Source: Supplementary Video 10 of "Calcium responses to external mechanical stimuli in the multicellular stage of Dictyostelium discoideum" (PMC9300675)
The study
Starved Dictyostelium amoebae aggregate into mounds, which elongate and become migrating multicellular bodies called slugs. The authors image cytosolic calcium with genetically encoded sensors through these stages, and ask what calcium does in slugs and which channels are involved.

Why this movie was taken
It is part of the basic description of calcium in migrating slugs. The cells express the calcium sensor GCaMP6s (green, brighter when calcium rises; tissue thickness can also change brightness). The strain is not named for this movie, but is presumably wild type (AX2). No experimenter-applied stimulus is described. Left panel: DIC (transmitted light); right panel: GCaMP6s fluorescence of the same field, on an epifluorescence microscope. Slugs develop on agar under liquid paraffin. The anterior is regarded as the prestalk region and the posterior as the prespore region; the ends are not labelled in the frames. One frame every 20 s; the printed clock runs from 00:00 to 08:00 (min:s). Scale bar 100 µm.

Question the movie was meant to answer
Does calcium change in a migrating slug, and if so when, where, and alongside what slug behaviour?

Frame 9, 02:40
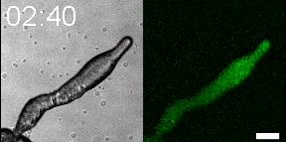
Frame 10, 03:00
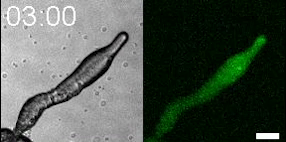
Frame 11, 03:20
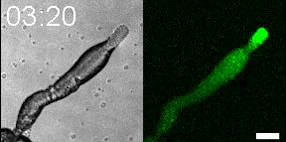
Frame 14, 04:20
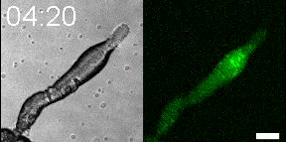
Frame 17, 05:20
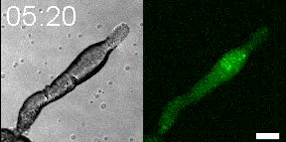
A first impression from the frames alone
A fast wave spreads back from the tip and stops at a sharp edge in the front third. Seen: the saturated zone ends near the tip-neck junction at 03:20 and about 125 µm farther back at 03:40, with an abrupt rear edge. Its mean speed is just over 6 µm/s, and more if it stopped early. At 04:00 no saturated front has moved on, and the rear is at most faintly brighter. A sharp edge is not what simple diffusion from the tip predicts; it suggests regenerative spread that then fails. Known: cAMP waves in slugs are slower, about 200 µm/min, and cross the prespore zone. Inference: conduction fails where cell type, coupling or excitability changes, perhaps at the prestalk-prespore boundary, or the relayed signal simply decays.

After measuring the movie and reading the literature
Slug calcium wave stalls behind the tip
When one slime-mould slug's tip landed on agar, a strong calcium rise spread back about 125 µm in 20 seconds and nearly stalled in the swelling behind the tip; but in the one slug filmed with a more sensitive sensor, both waves went on, weaker and later, to the rear.

The decisive tests cannot be run here: no cell-type marker, no faster recording, no second sensor in the same slug, no strain measurement. What follows separates what is seen from what is guessed.

Seen. A slug lowers its tip onto agar and its calcium sensor flashes. The rear edge of the bright zone lies 84 µm behind the tip at 03:20 and 209 µm at 03:40, then almost stops, creeping to 244 µm by 05:00. No rear transient above about 10% appears, while the same integration registers the swelling clearly. Background is flat. The observation is confirmed for this one event. The speed, about 6 µm/s, rests on one interval, and the swelling had already risen modestly at 03:20 (1.19 to 1.38), so it is uncertain.

Does the wave stop? Across four tip-started bursts in three slugs, strong signal was limited to the front in four. No rear wave was detected in two (this movie; Video 13), both with GCaMP6s. A weaker rear wave was detected in two, both in Video 9 with the more sensitive sensor: 0.4-0.6 of the front amplitude, peaking 20-30 s later. Sensor and slug are confounded, so a real block in this slug is not excluded, but stopping is not general.

Is the edge a boundary? The edge was steep in two of four bursts. In Video 9 burst 1 the peak falls from 13.9 to 5.8 near 72 µm, close to a visible constriction; but it recovers to 10.2 farther back. Burst 2 is graded, and Video 13 slows and fades without a step. These count against a fixed boundary. Squeezing one slug raises the front about 5.6-fold and the rear about 3.5-fold, and mid-body contact gives about 5-fold. So front and rear differ, but the rear can fire strongly; intrinsic weakness alone does not explain the missing rear signal.

My best guess, about 45%, is a spreading wave that excites the rear later and more weakly. Decay with distance is about 30%, conduction failure about 15%. The prestalk-prespore identity of the line and the regenerative mechanism are untested.

The paper prints these frames (Fig. 2c), states posterior propagation and reports an attenuated posterior response, but not the stall or delay. A review already says prestalk calcium responses are stronger. Slug cAMP waves run near 200 µm/min, and the source paper saw no cAMP change on squeezing, which weakens, without excluding, a cAMP carrier. What is left is a modest quantitative addition to a known front-rear difference.

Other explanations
(1) Decay with distance of a diffusing or relayed signal, regardless of cell type, about 0.3. For: Video 13 half-maximum edge at 40, 60, 80, 80, 90, 100 µm in successive frames, slowing, faint edge halting near 130 µm; burst 2 of Video 9 is graded; absolute stop distances differ (209, about 72, about 130 µm). Against: steep edge in the main movie and Video 9 burst 1; rear recovery in burst 1. (2) True conduction failure at a boundary, about 0.15. For: no rear transient in main movie, although rear tissue can fire. Against: 2 of 2 Video 9 bursts cross, in another slug with another sensor. (3) Directly strained tissue only, about 0.08. For: in Video 11 signal and flattened patch look alike. Against: here the swelling keeps its DIC edge and peaks after the tip; internal strain was not measured. (4) Display, focus or thickness artefact for the main rise, under 0.02: flat background, DIC shape nearly unchanged from 03:20 to 03:40. A sharp edge does not prove regenerative spread, given 20 s frames and clipping.

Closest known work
PMC9300675 (opened; source) is nearest: same event and images, posterior propagation, attenuated posterior response to squeezing. PMC11274586 (opened, passages; review): calcium transients to cAMP or mechanical stimuli are stronger in anterior prestalk than posterior prespore cells; cites a store difference. PMC6478855 (opened, passages): cAMP waves from slug tip through the back at about 200 µm/min; different messenger, periodic, slower than the apparent speed here. PMC6345914 (opened by keyword; its abstract in search says cAMP oscillations gradually disappear in slugs): no slug calcium result in the passages returned. Left as new: only the measured stall (1 event) and the rear delay of 20-30 s at 0.4-0.6 of front amplitude (2 bursts, 1 slug).

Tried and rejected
Quadratic trend residuals gave apparent rear rises of 30-88% in frames 11-13, against my reading at face value; rejected because baseline scatter was 10-20%, the slug shifts laterally out of the narrow strip before contact, and the residuals fall from frame 11 rather than follow a wave. Ratios to pre-contact frames also show 1.15-1.3 out to about 300 µm at 03:20, same confound. Tip ratios to late frames are inflated because the tip dims after contact. Video 14 column sums have near-zero background and show locality only. Video 9 values are colour-bar positions, not calibrated ratios, and bins at the two ends are unreliable. Video 13's clock steps 20 s while its caption says 15 s, so I give positions, not speeds. First script failed. Earlier wording of a boundary at a repeatable position one third back was withdrawn: one slug, one clear step.

